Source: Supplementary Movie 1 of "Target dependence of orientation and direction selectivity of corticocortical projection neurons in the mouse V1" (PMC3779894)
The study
The authors inject virus into the primary visual cortex (V1) of wild-type C57BL/6 mice and, about three weeks later, use in vivo two-photon microscopy through a cranial window to record from the axons that V1 neurons send to two higher visual areas, AL and LM. They ask how these axons respond to visual patterns.

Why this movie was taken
It is the example recording of axonal calcium signals in a lightly anaesthetised mouse (isoflurane) shown visual stimuli. Infected V1 neurons express the calcium sensor GCaMP5g (shown in grey, brighter when calcium rises); axonal boutons appear as bright varicosities along thin fibres. A red protein, TurboRFP, was co-injected to locate the projections. There is one panel. Imaging was at 30 Hz over a 64 µm square (512 × 512 pixels, about 0.125 µm per pixel, if uncropped); the movie plays at 8x speed. Stimuli in the study were drifting gratings alternating with uniform grey, usually 4 s each. The area, the exact stimulus, its timing and the time between movie frames are not stated for this movie.

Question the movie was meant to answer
Does the fluorescence of individual boutons and fibres change during the recording, and if so which ones, when, and together or separately?

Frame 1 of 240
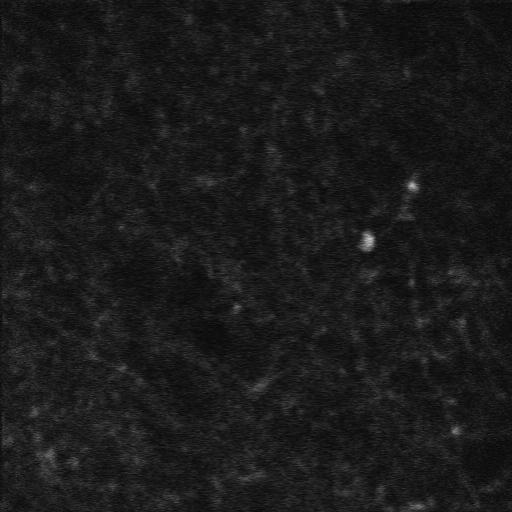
These are the long-range axons of V1 neurons, running through higher visual area AL or LM and carrying V1's output to the cells there. Each axon is a thin fibre strung with boutons, the swellings that hold synaptic vesicles. When a spike arrives, voltage-gated calcium channels open and calcium enters, triggering glutamate release if the axon is excitatory, as most long-range cortical projections are. GCaMP5g binds that calcium and brightens, so it reports presynaptic activity rather than release itself. It is dim at resting calcium and outlasts each spike by hundreds of milliseconds, so bursts should appear as smooth transients. The experiment asks which boutons are driven by visual patterns; boutons on one axon should tend to brighten together because they share its spikes.

At this moment most of the labelled arbor is probably near rest: fibres and varicosities barely rise above the neuropil. A few boutons stand out, notably a large one, roughly 2–3 µm across, and a smaller one nearby, with a faint fibre segment between them that may link them. They could be active now, or simply hold more sensor or have higher resting calcium; one frame cannot separate these. The dark, unlabelled patches are probably cell bodies or vessels among the axons.

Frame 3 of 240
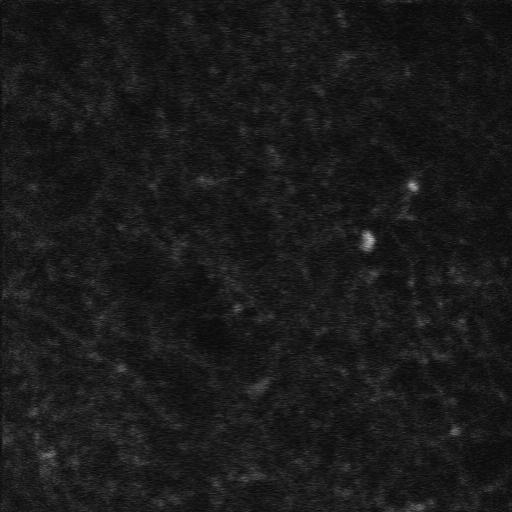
The V1 axons show no clear calcium transient over this interval. The large bouton and its smaller neighbour keep nearly the same GCaMP5g signal in all three frames, and no dim bouton or fibre rises and stays up. The thin fibres and surrounding neuropil vary slightly, but by no more than expected from photon noise or small tissue movement, so I would not read that as spiking.

The steadiness of the two bright boutons makes a brief transient caught at its peak a little less likely, because calcium clearance and sensor unbinding should then dim them. How much less depends on the unstated time between frames. A high sensor load or raised resting calcium would explain a constant signal, but so would sustained firing. For the rest of the arbor, the quiet would fit a grey-screen period or a stimulus these axons do not prefer, though the stimulus timing is unknown. These frames serve as a provisional baseline for judging later rises.

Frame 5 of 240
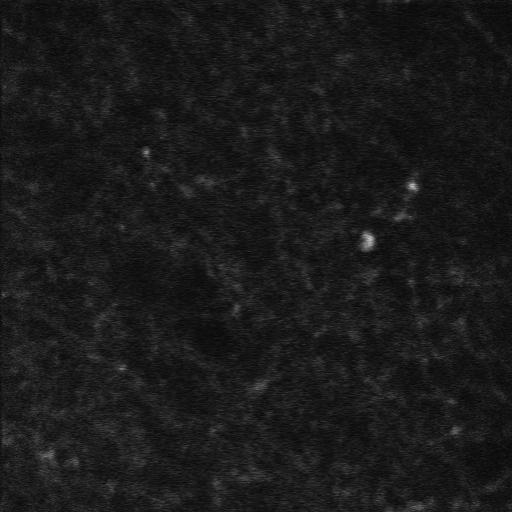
One V1 bouton has probably just fired, the first candidate calcium transient in this recording. A varicosity about 1 µm across, far from the two steady bright boutons, is indistinguishable from neuropil until the last frame, where it stands out clearly. An abrupt rise fits calcium entering with one or more spikes and binding GCaMP5g faster than it is later cleared. Fainter swellings within about 10 µm also brighten in that frame, as they would if they shared its axon, but no continuous fibre links them convincingly.

The rise is local: most other boutons stay near baseline, and the steady pair hardly changes. The short fibre segment between that pair, however, brightens by roughly two-thirds in the same frame, so a second axon has probably fired too. That suggests a few axons are active rather than the whole projection. A small focal shift could also bring a bouton into view, so its persistence and decay will be the test. Without stimulus timing, visual drive and spontaneous firing remain equally open.

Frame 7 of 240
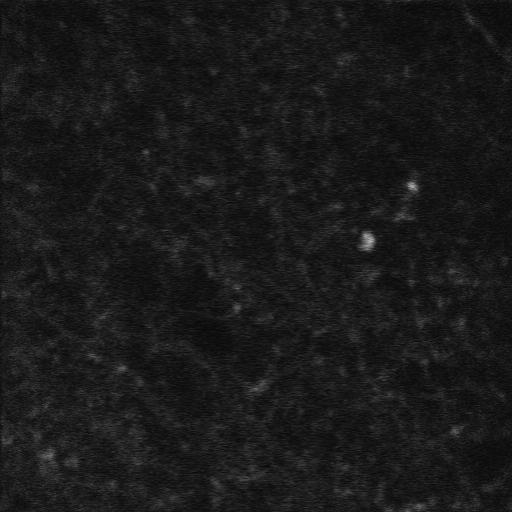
The V1 axon that began to light up in the last interval completes a calcium transient here, which strengthens the case that it fired. Its small bouton stays bright for one more frame while the fibre beyond it and a second varicosity about 7 µm away rise with it, and then all three fall together. That supports a single axon carrying shared spikes, supplying the link I could not see earlier. The bouton's lead is too slow for spike conduction, so further spikes probably summed until the dimmer parts became visible. An adjacent elongated swelling barely changes and probably belongs to another axon.

A separate, distant fibre also brightens at the peak but fades less, and the segment near the steady pair brightens and dims. The overlap could reflect common visual drive or chance spontaneous firing. The large bouton holds steady, so a whole-field focal shift is unlikely, and its constant signal still looks like sensor load or raised resting calcium.

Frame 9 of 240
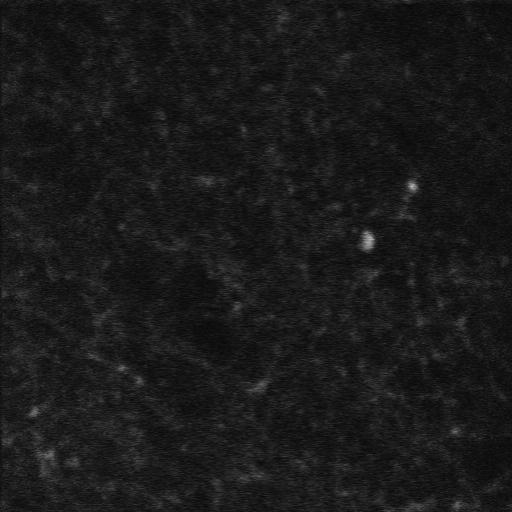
Activity in the V1 projection is passing between axons rather than rising throughout it. A bouton far from the steady pair goes from near neuropil level to faint, then clearly bright, over three frames, as expected if spikes keep admitting calcium faster than it is cleared. About 12 µm away, two varicosities roughly 3 µm apart behave less alike: one was already bright and changes little, while its neighbour brightens at the end and a fibre leading to the pair becomes clearer. Unequal sensor load or calcium entry could make two boutons of one axon respond differently, but with only one changing they may equally lie on two crossing axons.

Meanwhile the distant fibre that had lingered fades almost into the background, completing its own slower transient, perhaps because its firing lasted longer. These offset time courses suggest separately firing axons, though common drive with different delays remains possible. The large bouton is still steady, but its thickness makes it a weak focus check for thin fibres.

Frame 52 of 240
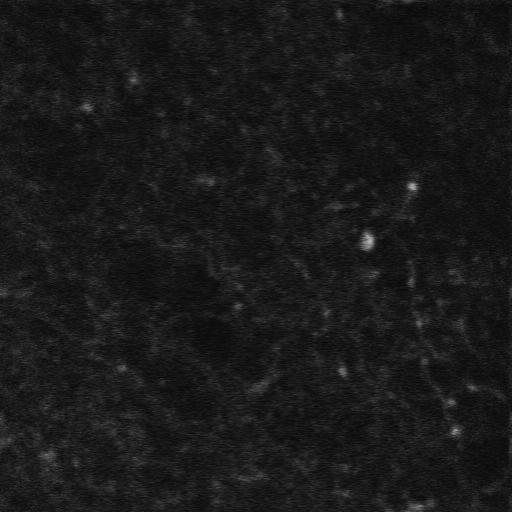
Several V1 axons have begun firing in repeated, staggered bursts. The beaded axon below the steady pair, its boutons and shaft lit together over more than 30 µm, produces three strong transients peaking near frames 16, 23 and 31. A chain of thick boutons beside it peaks within about two frames of each. The axon that fired at frame 6 fires again near frames 14, 22 and 30, slightly earlier each time. This spacing of about eight frames suggests a shared repeating drive, visual or intrinsic.

Other axons then take over. Two boutons about 4 µm apart flare weakly at frame 38, then strongly together at 46 after a near-quiet moment, and fade within about two frames, as expected from a brief burst shared along one axon. As they dim, a second axon lights up along roughly 15 µm, its boutons and shaft rising and falling together over about five frames, which suggests more prolonged firing.

The beaded axon brightens only weakly in the same period, dims, then partly recovers in the current frame, so it probably fired again. A nearby curved fibre appears with this second rise and may be a branch. The steady pair remains constant throughout, favouring high sensor load, raised calcium or autofluorescence there.

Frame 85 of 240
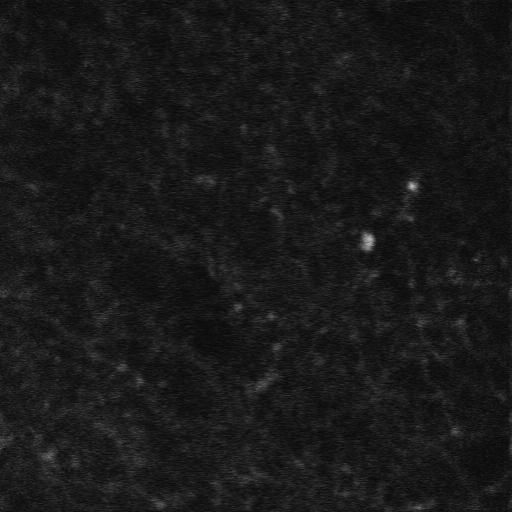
The V1 axons begin to repeat an earlier sequence. The beaded axon peaks near frames 56, 62, 71 and 80, and the chain of thick boutons beside it fires hard at 64 and 72, 48 frames after its peaks at 16 and 24. At its brightest, a thin process seems to join the chain to the beaded shaft near the steady pair, so they could be branches of one neuron. Yet the chain is still dark at the beaded axon's frame-62 peak and reaches its own two frames later, which fits crossing axons with separate spikes better. The pair 4 µm apart flares at frame 70.

A weaker cluster follows. The beaded axon brightens over about 20 µm and fades within roughly six frames. Near its peak, an axon beside the dark patch lights along some 15 µm, and the two boutons 3 µm apart brighten together. They need not share an axon, because one brightened alone near frame 59. Another long fibre flares two to three frames later, a lag too long for spike conduction, so it is probably a separate neuron.

The curved fibre stays dim while the beaded axon peaks, so it more likely belongs to another neuron. By frame 85 the arbor is nearly silent, and the steady pair is unchanged.

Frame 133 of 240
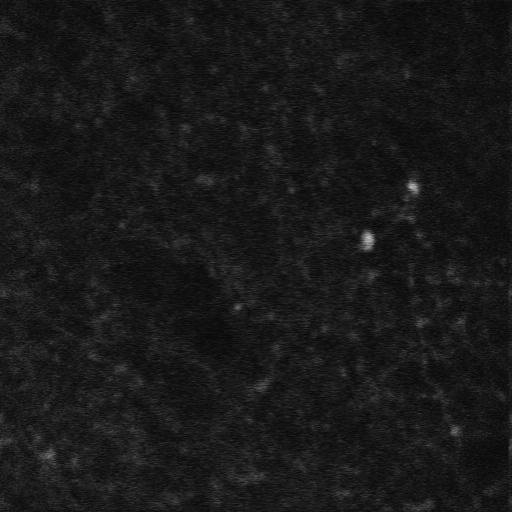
The V1 axons run through their sequence again. The pair 4 µm apart flares at frames 86 and 94, 48 frames after its flares at 38 and 46, while the beaded axon is almost silent. The beaded axon then fires from about frame 103, most strongly near 112 and 119, joined by the chain at 112 and 120. Recurrence at the same interval in axons that differ in timing favours a repeated set of visual patterns over random spontaneous bursts.

The beaded axon ends with two bouts. Its boutons and shaft brighten over about 25 µm, peak near frame 127, fade together across roughly three frames, then rise abruptly again to a weaker peak at 131. A synchronous second rise points to renewed spiking of this one neuron, because clearance alone would only dim it. The smaller peak probably means fewer spikes.

The pair 4 µm apart flares for about one frame near the first peak. As the beaded axon fades, the axon beside the dark patch lights along some 17 µm, and one of the boutons 3 µm apart brightens without its partner, so those two probably lie on different axons. Neither joins the second bout, which argues against movement or a purely common drive. By the end the arbor is nearly quiet, and the steady pair is little changed.

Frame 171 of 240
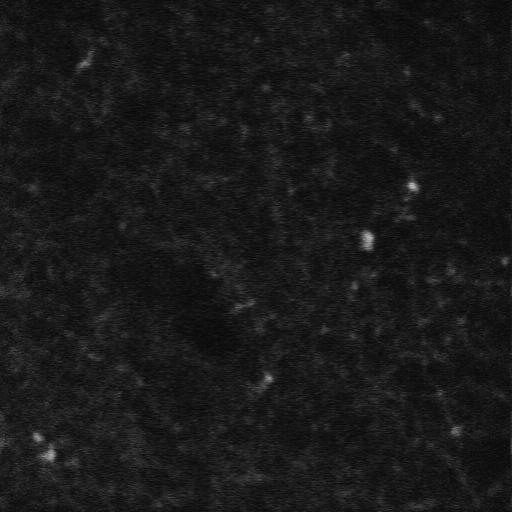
The V1 axons go through the sequence once more. The pair 4 µm apart flares at frames 134 and 142, and the beaded axon, only weakly active then, fires two strong bursts peaking near 159 and 167. In the second its boutons and shaft switch on together within one frame over about 30 µm, peak in the next, and fade over roughly four. That asymmetry fits a brief spike train loading calcium quickly, followed by slower clearance and sensor unbinding. The chain beside it flares at 160 but responds only modestly to the second burst. Faint twigs beside the shaft at the peak may be collaterals or crossing fibres.

Other axons keep different times. A second pair of boutons about 3 µm apart, some 14 µm from the pair described before, flares together near frame 163, falls quiet through the beaded axon's second burst, then brightens together again about eight frames after the first flare, as expected on a shared axon. A fibre beside the dark patch brightens near the end. This alternation suggests neurons with different stimulus preferences.

The resting neuropil and the edge of the dark patch have slowly changed, which points to gradual focal drift, so an axon first seen now may have entered the plane rather than begun firing. The steady pair stays bright.

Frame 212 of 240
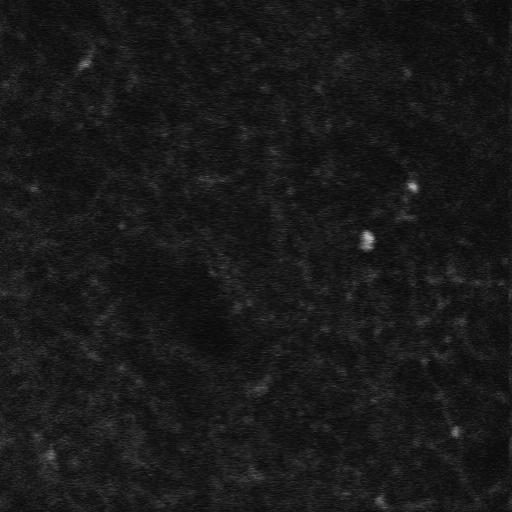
Several V1 axons fire almost together here, among the most synchronous episodes so far, then the arbor returns nearly to rest. The beaded axon, after transients near frames 174 and 200, lights up along some 35 µm within one frame, peaks over the next two and is almost at baseline about three frames later. The neighbouring chain of boutons rises in the same frame but brightens more gradually and still glows strongly as the beaded axon dims, so its spiking probably lasted longer. The chain stayed dark at 174 and 200, so the two are more likely separate neurons sharing part of their drive than branches of one. Both peak here 48 frames after their previous strongest flares, which favours visual drive over a chance population burst.

The twigs beside the beaded shaft reappear where they meet it and rise and fall with it, so they are more likely short collaterals than crossing fibres.

Other axons keep their own timing. The pair 4 µm apart flares at frames 182 and 190, the second pair 3 µm apart just before the large burst, and a distant fibre for only one frame. A thin fibre on the far side of the beaded axon appears as the burst peaks. The steady pair stays unchanged, which argues against an abrupt focal shift but not slow drift.

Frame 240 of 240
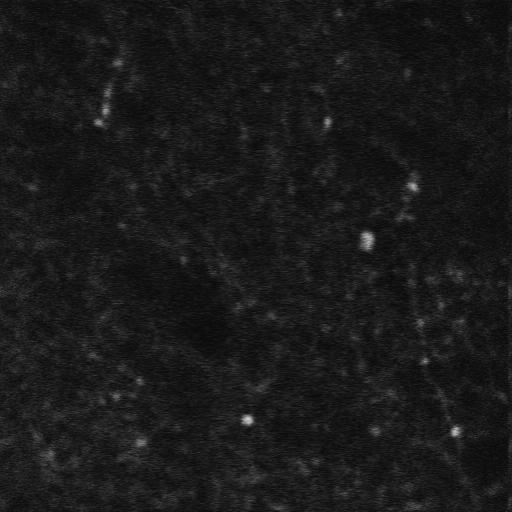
The V1 axons end the recording mid-episode, again taking turns. The beaded axon fires near frames 215 and 223, then falls nearly silent, and the axon beside the dark patch lights at 224. The pair 4 µm apart flares at 230 and more strongly at 238, nearly vanishing by 240. Both flares come 48 frames after its previous two. A distant chain of boutons switches on at 238 but fades more slowly.

Two boutons about 14 µm apart, at rest at frame 212, brighten together near frames 215, 220, 232 and 239. Their repeated shared rises suggest one axon whose connecting shaft is unseen, or co-active neurons. A third bouton, 8 µm from one of them, is bright at 232 but rises only slightly by 239, so it probably belongs to another axon. Between these bouts most of the arbor is quiet. The beaded axon lights along at least 20 µm only in the final frame, so its decay is not seen.

Overall, boutons along a fibre tend to fire together while different axons keep separate times. That fits axons with different preferences driven by a repeating set of stimuli, although no stimulus record confirms it and some axons do not follow the cycle. The steady pair never joins in, so its brightness says little about spiking.

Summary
V1 axons carry spikes into AL or LM, where each spike admits calcium into boutons and GCaMP5g reports its build-up and clearance. A few axons brightened from frame 5. The beaded axon was quiet at first, then began a long series of transients peaking from frame 16. Its boutons and shaft rose together within about one frame and faded over several more, as expected for shared spikes followed by clearance.

Activity follows a nested rhythm. Transients tend to come every 8 frames, and the whole pattern repeats every 48: across the most active sites, signals 48 frames apart correlate at about 0.7, those 24 apart not at all. The beaded axon peaks strongly near frames 24, 72, 112, 160 and 208 and is nearly silent around 84–100. The boutons 4 µm apart fire elsewhere in the cycle, at 46, 94, 142, 190 and 238. Such precision strongly favours a repeating visual sequence over spontaneous bursts. The steady pair shows no transients. The movie ends as the beaded axon rises again.

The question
Yes. Individual boutons and fibres change their fluorescence repeatedly. Boutons joined by a visible shaft brighten together, best seen in the beaded axon. Different axons often take turns but sometimes overlap, as near frames 24, 72, 160 and 208. The large bouton and its smaller neighbour do not join in. Proximity is not enough: one pair 3 µm apart mostly fires separately, while another fires as one. The movie answers only partly which boutons belong to one neuron, since many shafts are invisible, and what drives them, since no stimulus record is given. Slow focal drift means that axons seen only early or late may have left or entered the plane rather than changed their firing.

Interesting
First, the rhythm could mean six stimuli, one every 8 frames, graded by each axon's preference. Activity falls mostly in about half of each 8-frame step, as expected for pattern alternating with grey. If each step is the study's usual 4 s plus 4 s, a frame lasts about 1 s. GCaMP5G's decay half-time in vitro is about 0.28 s (PMC3586699), so transients lasting several frames would then need continued spiking. I am confident of the rhythm, moderately of its cause. Stimulus records, shuffled order and blank trials would test this.

Second, neighbouring axons prefer different steps. The boutons 4 µm apart fire at 38 and 46 and again at 70, half a cycle after 46, which would be opposite directions if the steps were six directions in order. The curved fibre, 5–6 µm from a beaded bouton, brightens faintly near 94, 142, 190 and 238, when that bouton is weak. Different preferences may thus reach one small volume. Some axons, such as the one firing near frames 42, 49 and 148, ignore the cycle and may be spontaneous. My confidence in tuning is moderate, in direction low. Tuning curves with tracing would test it.

Third, the steady pair may hold excess sensor or chronically raised calcium, or be autofluorescent or unhealthy. Its lack of transients is clear, its cause is not. The GCaMP-to-TurboRFP ratio, emission spectra and later electron microscopy could separate these.

